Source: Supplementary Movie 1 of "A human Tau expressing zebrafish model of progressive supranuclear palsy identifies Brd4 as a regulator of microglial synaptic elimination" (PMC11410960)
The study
The authors made transgenic zebrafish that express wild-type human 0N/4R-Tau in neurons (Gal4/UAS, pan-neuronal elavl3 driver), to model progressive supranuclear palsy, a human disease in which this protein accumulates and eye movements are affected. They test these larvae for neurological and cellular changes.

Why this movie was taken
It gives example recordings from an optokinetic test, in which a moving pattern is used to evoke reflex eye movements. Larvae are 5 days post-fertilization, held in methylcellulose and filmed from above under infrared light at 30 frames/s; no fluorescence is shown. Left panel: CONTROL (same driver and nuclear mCherry reporter, no Tau). Right panel: TAU. The two were recorded separately with identical stimuli and joined. The striped bar at the top is a linear rendering of the stimulus, a sinusoidal grating (15° per cycle, moving at 15°/s) projected into the left visual field. Playback is 3x actual speed. No clock or scale bar is given. In the last frame only the bar is visible.

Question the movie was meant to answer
How do the two eyes move in response to the moving grating in each larva, and do the control and Tau larvae differ?

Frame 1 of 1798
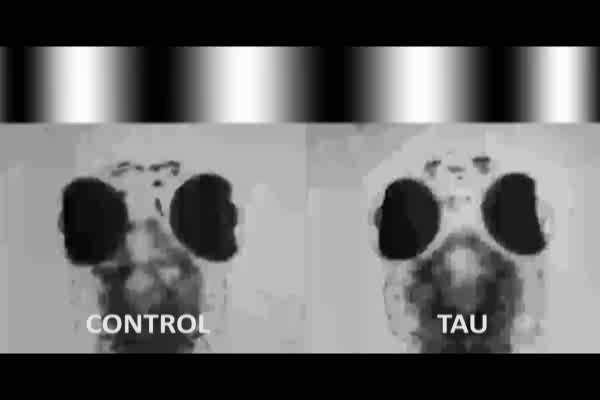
Each larva is about to be tested on its optokinetic reflex, which rotates the eyes to follow a moving scene and keep the image steady on the retina. In zebrafish generally, direction-selective retinal ganglion cells report the drift to the pretectum on the opposite side of the brain. Hindbrain circuits then drive the abducens and oculomotor motor neurons, which pull on the horizontal eye muscles. Slow following is interrupted by quick resetting saccades, generated by separate brainstem burst neurons. Here the grating reaches only the left visual field, so the left eye should provide most of the drive, while the right eye moves through central connections that yoke the two.

In the Tau larva, neurons carry human 0N/4R-Tau, a microtubule-binding protein. The test asks whether this alters following, resetting or yoking. A deficit could arise anywhere from retina to muscle, since eye movement reports only the pathway's output.

Both larvae have a well-formed pair of eyes, dark with retinal pigment, with the lenses facing outward. The Tau larva's eyes are angled slightly forward, but one frame cannot separate a resting position from a moment within a movement. No gross head or eye malformation explains a difference in advance, and neither reflex performance nor drift direction can be judged yet.

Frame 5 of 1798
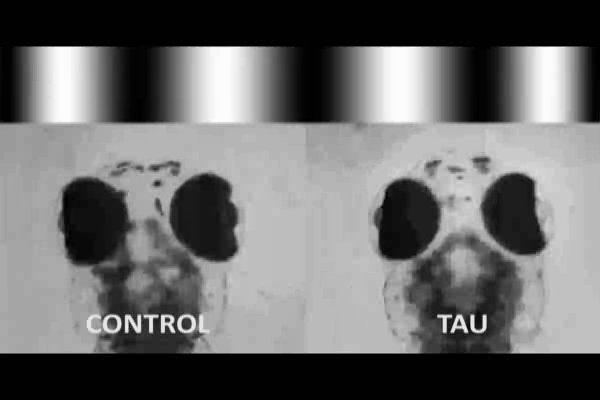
The control larva's eyes have probably already begun to follow the grating. Both turn in the same rotational sense, the left slightly toward the tail and the right slightly toward the nose, but by only 1–2°, which is near the limit of what can be resolved. A gradual, conjugate turn of this kind is what an optokinetic slow phase should look like. Meanwhile the pattern shifts by about a sixth of its drawn cycle, toward the control side of the display. That pairing suggests the grating is moving temporally for the left eye, if the view is not mirrored.

Four frames probably cover about 0.4 s of real time, assuming a 30 frames/s file at three-fold speed. Retinal motion detection, pretectal integration and the build-up of motor neuron firing all take time, so the grating may have been drifting before the recording opens.

The Tau larva shows no clear turn in either eye, which stay angled forward. So brief a stretch shows no deficit: the stillness could be longer latency, a pause or weak drive.

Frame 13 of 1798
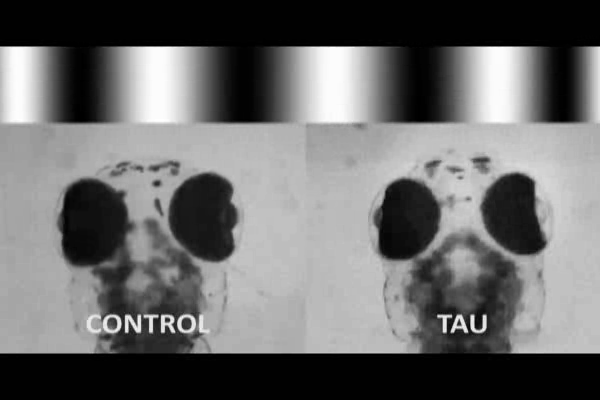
The control larva makes its first resetting saccade. Its slow phase continues for a few frames, with the left eye turning toward the tail and the right toward the nose. Both eyes then jump back together by roughly 5–9° within no more than about six frames, the left nasally and the right temporally, against the preceding turn. The slow turn and the quick return form one beat of optokinetic nystagmus. In zebrafish generally, quick phases like this are conjugate saccades that recentre the eyes (PMC7618497), driven by hindbrain burst neurons. Here they would excite the left medial rectus (oculomotor nucleus) and right lateral rectus (abducens), the pair opposing the slow phase.

The right eye takes part in both phases although the grating is presented on the left, so central yoking appears to work. The fast return also supports a grating that drifts temporally for the left eye.

The Tau larva's eyes still show no clear following and no quick phase. The interval is too short to separate longer latency or a pause from weak drive.

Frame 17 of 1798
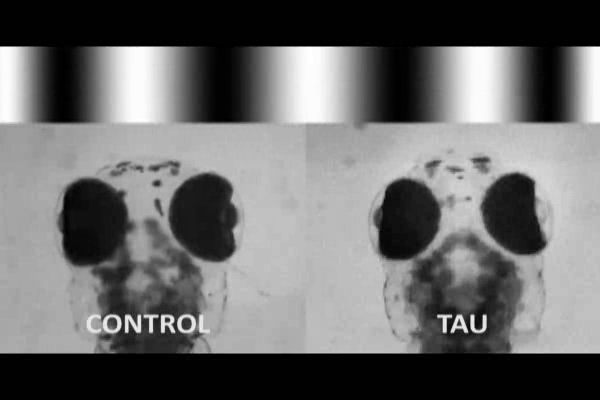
The control larva has restarted its slow phase after the reset. The right eye creeps nasally by 1–2° and the left eye temporally by about a degree or less, the same rotational sense as before the saccade. The small size reflects the short interval of four frames. Drive has passed from the burst that reset the eyes back to motion-driven firing: probably the left lateral rectus (abducens) paired with the right medial rectus (oculomotor), linked by internuclear neurons. Residual image slip on the left retina is what keeps this drive going.

Both eyes stayed near their new positions at the end of the quick phase and did not spring back, which suggests that tonic, position-holding activity changed along with the saccade.

The Tau larva's eyes keep their starting angles, while the control has already completed one following-and-reset beat and begun another. The difference is growing, but late onset, weak drive and an ordinary pause all remain possible.

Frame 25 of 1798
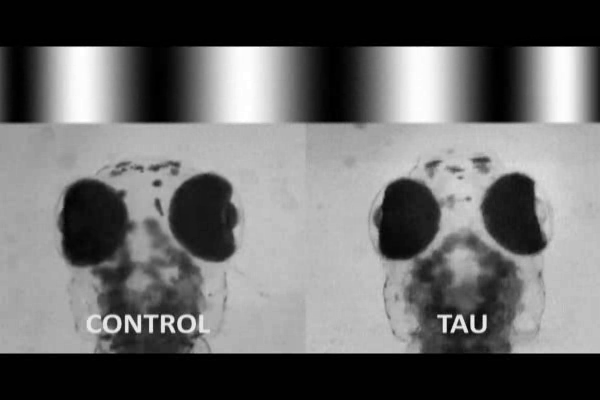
The control larva completes a second slow phase and begins a second reset. Its left eye turns temporally and its right eye nasally by a few degrees, then both start back quickly the other way in the last few frames. The two phases nearly cancel, so the eyes end close to where this interval began even though the reflex has been running throughout. Alternating slow and quick phases at this pace are optokinetic nystagmus: pretectal velocity drive pushes the eyes with the grating, and burst neurons bring them back before they drift far.

The Tau larva now shows its first sign of following. Its left eye drifts temporally by about 1.5° and its right eye nasally by 0.5–1°, the same sense as the control's slow phase and the grating. The drift is smooth, much slower than the control's, and without a quick phase. It is small enough to need confirmation, but if it continues, late and weak drive would fit better than none. It does not say whether the visual, central or motor stage limits the response.

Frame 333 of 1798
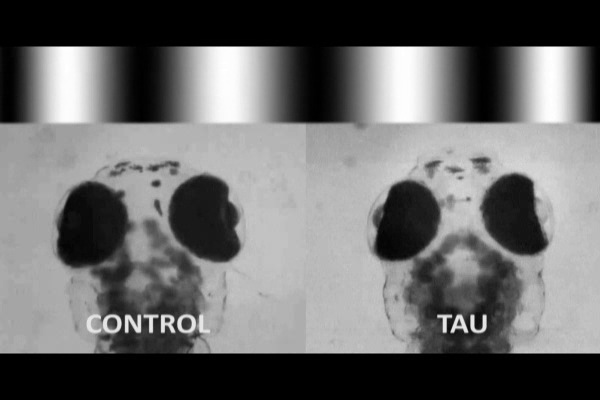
The control larva is tracking every reversal of the grating with vigorous nystagmus. The drift has switched direction every 60 frames, five times so far. Each time the control's slow phase has switched with it, broken by about nine quick resets. Over the latest cycle the left eye sweeps smoothly nasally by 20–30° with no reset, while the right eye turns temporally by only about 4°. Such inequality is expected when the unstimulated eye is only partly yoked; in larvae with that eye shielded, its response is markedly weaker (PMC8233042).

The sweep exceeds the 15° that one drawn cycle should represent, so the bar's cycle is probably not a 1 s clock. At about 0.1 s per frame, the eye would move at roughly 11°/s, below the grating's 15°/s.

The Tau larva does follow, but weakly. Its left eye drifts nasally by about 11°, temporally by 4°, nasally by 7–8° and temporally by 2°, turning several frames after each reversal. The right eye follows in the same sense by only 1–2°. Neither eye makes a quick phase, and the left is left about 10° more nasal. Motion direction therefore reaches its motor neurons, while slow-phase drive is weak and resetting is absent so far.

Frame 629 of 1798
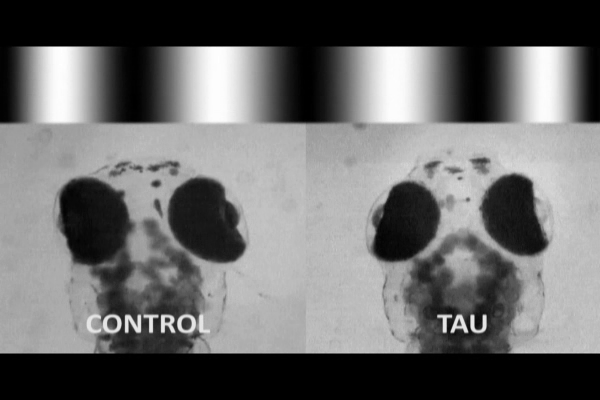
The control larva is now sweeping the other way, with the grating. After five more reversals, the last about 28 frames ago, its left eye turns temporally by about 20° over the latest cycle and its right eye nasally by about 6°, with no reset until the eyes reach their extreme. This probably pairs the left lateral rectus (abducens) with the right medial rectus (oculomotor). Across this interval the slow phase has reversed with every change in drift, with about eight quick resets. The right eye follows much better when it must move nasally than when it must move temporally, so yoking depends on direction.

The Tau larva's left eye also changes direction with each reversal, but its excursions have shrunk: about 4–5° nasally, then 2°, 3° and 2°, until almost nothing is measurable in the latest cycle. Its right eye moves in step by only about 1°. No quick phase appears in either eye. Its left eye now sits about 3° more nasal than in the last note. Following is fading as that eye lies well toward the nose. Without resets, the eye may be running out of range, although fatigue of the visual drive would look similar.

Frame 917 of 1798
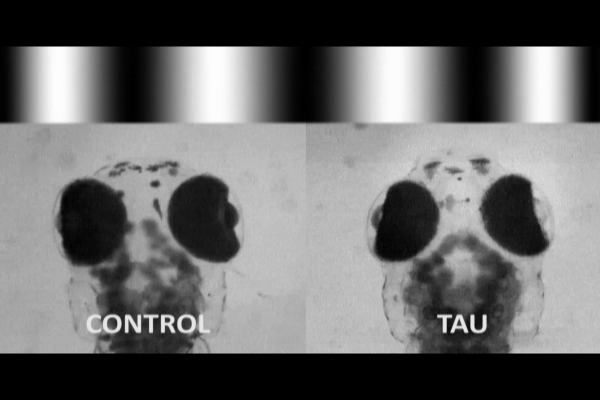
The control larva is in steady sawtooth nystagmus. The grating has now kept drifting temporally for the left eye without reversing, and both eyes ramp with it and are snapped back by eight conjugate saccades, the largest near the end of the interval. In the latest cycle, just after one of these, the right eye climbs nasally by 8–10° and the left eye temporally by 5–8°, starting slowly and then sweeping smoothly. Burst neurons thus keep returning the eyes to where the slow phase has room to run. During this temporal drift the yoked right eye moves as much as the stimulated left eye, unlike during nasal drift.

The Tau larva responded to the sustained drift with one long, slow turn. Over roughly 200 frames its left eye crept temporally by 5–6° and its right eye nasally by about 4°. Both then stopped and have held those angles, with no measurable movement in the latest cycle. No quick phase brought them back. In human saccadic gaze palsy, including that of progressive supranuclear palsy, optokinetic stimulation classically produces this kind of slow tonic deviation without quick phases (PMC5572401). The resemblance is suggestive, but weak visual drive could also leave the eyes too little displaced to trigger a reset.

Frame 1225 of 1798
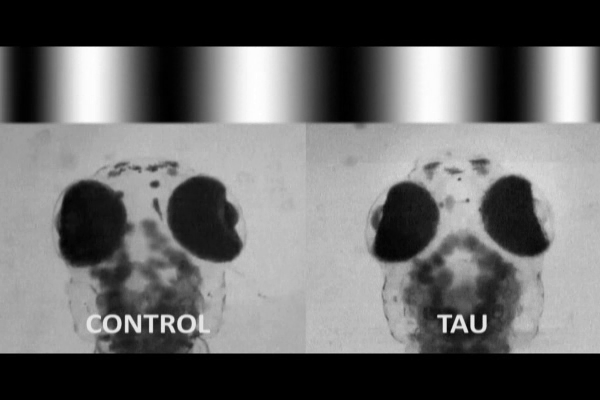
The control larva has just switched its following from temporal to nasal for the left eye. Until about 24 frames ago the drift had stayed temporal, and its nystagmus had slowed: only four conjugate resets, with slow phases losing speed. In wild-type larvae of this age, slow-phase velocity also declines during sustained stimulation (PMC6910917), so this is probably adaptation. After the reversal, the left eye turns nasally by roughly 10° within about 15 frames, then makes a small, quick temporal reset of 3–6° and starts nasally again. The right eye turns temporally by about 4° without a matching reset. Drive has moved to the opposite muscle pair, probably the left medial rectus (oculomotor) and right lateral rectus (abducens), and this quick phase is largely monocular.

The Tau larva held its eyes nearly still, within about a degree, through the rest of the temporal drift. After the reversal its left eye begins a smooth nasal drift of about 1–1.5°, and the right eye turns temporally by about 0.5°. Motion signals therefore still reach its eye muscles after a long hold, and saturation or adaptation to one direction explains the hold better than complete failure of the visual pathway. It still makes no quick phase.

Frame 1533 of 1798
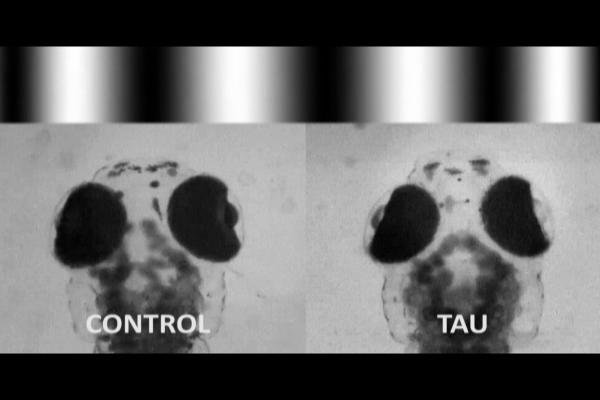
The control larva's left eye is running a nasal nystagmus almost alone. During this uninterrupted nasal drift it has swept nasally again and again, and seven large temporal saccades have reset it. The right eye first slid temporally by about 10°, then settled, with only small jumps of a few degrees. In the latest cycle the left eye turns nasally by about 8–10° without a reset, while the right eye barely moves. Lateral-eyed animals, zebrafish included, generally follow nasal motion better than temporal motion (PMC6910917), so an unstimulated eye that would have to turn temporally is probably the least well driven.

The Tau larva continued the smooth nasal drift of its left eye, by about 8° over roughly 140 frames, and has since held that position. Its right eye has kept nearly the same angle. The shift was gradual and followed the reversal of the grating, which makes slow following far likelier than a spontaneous movement. As before, the eye travels once in the direction of motion, stops well over toward the nose and is not reset. The left medial rectus can thus be recruited slowly and held, while the quick-phase command that resets the control's eye is missing or is never triggered.

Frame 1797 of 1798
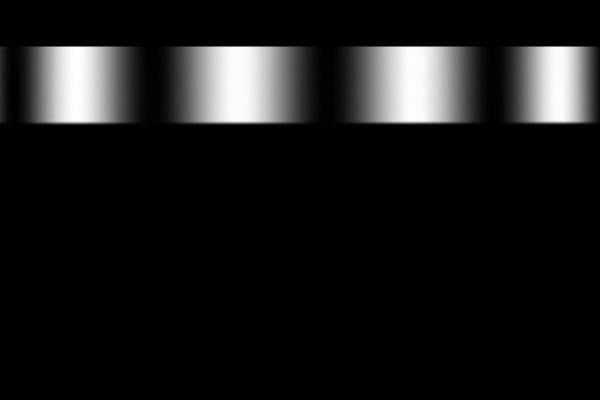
The control larva is still following when the recordings end. Its left eye kept turning nasally with the drift and was reset by about four large temporal saccades, fewer than in the previous stretch, with slower slow phases. In the last full visible cycle that eye turns nasally by another 8–11°, while the right eye shifts by less than a degree. Its final angle lies somewhat more temporal than in the last sample only because a reset intervened. The blank panels report nothing about the reflex.

The Tau larva holds its left eye well toward the nose, easing back by about 2° over the whole interval. Its right eye turns nasally by about 2–3°, mostly in one small shift spread over some 15 frames, much slower than the control's saccades and against the direction expected for conjugate following. The eyes therefore end slightly more converged, with no clear following of a drift that continues throughout.

The control paired strong slow phases with repeated resets to the end. The Tau larva showed slow, weak following after changes in direction and no quick phase. That points to reduced velocity drive together with missing resets, though one larva of each type cannot establish Tau as the cause or locate the site.

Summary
The optokinetic reflex turns retinal image motion into eye rotation, through retinal ganglion cells, pretectum and hindbrain motor circuits, while burst neurons add quick resets. The grating begins with temporal drift for the left eye, reverses every 60 frames up to frame 601, then drifts temporally until 1201 and nasally to the end. If the file plays at 30 frames/s, this is a reversal every 6 s for 60 s, then 60 s each way. The control's eye turns more than 15° in one drawn cycle, so that cycle is probably not 1 s.

The control shows nystagmus throughout. Slow phases reverse with the grating, and about forty quick resets return the left eye. The right eye follows well during temporal drift (moving nasally itself), but hardly at all during nasal drift. Both slow phases and resets become less vigorous during the long one-way drifts.

The Tau larva follows weakly and smoothly. Its left eye oscillates with the early reversals, from about 11° down to 1–2°, and its right eye by only 1–2°. In the long drifts it turns slowly once, by 5–6° temporally after 601 and about 9–10° nasally after 1201, then holds. No resetting saccade is visible in either eye.

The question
The movie answers this for the two larvae shown. The control's eyes pair large slow phases with quick resets in both directions. Its left eye sweeps 20° or more within one drawn cycle when its drive is strongest (frames 310–334 and 604–628). The Tau larva's slow phases have the right direction, since the drift of both eyes reversed in all nine half-cycles examined between 70 and 610, but they are far slower, at best roughly a fifth of the control's left-eye speed. Its head rotates by less than 0.2°, so head movement does not explain this. Its largest change over any three frames is about 1°, against resets of roughly 5–18° in the control.

The Tau larva therefore sees the motion and can move its eyes. Reduced slow-phase drive and absent quick phases are the visible differences. One larva per genotype cannot establish that Tau is the cause, or whether retina, brain or muscle is affected.

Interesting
First, the Tau larva's eyes drift with the stimulus, stop and are not reset. In human saccadic gaze palsy, optokinetic stimulation classically gives slow tonic deviation without quick phases (PMC5572401). The observation is secure for this larva. A failed burst generator is a guess, because its left eye reached nasal angles at which the control was usually reset, whereas its temporal turns stayed small. Evoking spontaneous or startle-linked saccades, or imaging burst neurons, would separate lost generation from lost triggering.

Second, the Tau larva's early oscillation shrank while its left eye moved nasally. Without resets, a stronger nasal response would ratchet the eye toward its limit, where further following has no room. Fatigue of visual drive could look the same. Confidence is moderate. Starting trials from different eye positions would test it.

Third, the control's right eye is well yoked for temporal drift and poorly for nasal drift. A nasal-motion preference in each eye, known in zebrafish (PMC6910917), could produce this, and so could reflections seen by the right eye, which are known to inflate apparent yoking (PMC8233042). The asymmetry is fairly secure in this animal, its cause is not. Shielding the right eye and stimulating each eye in turn would test it.

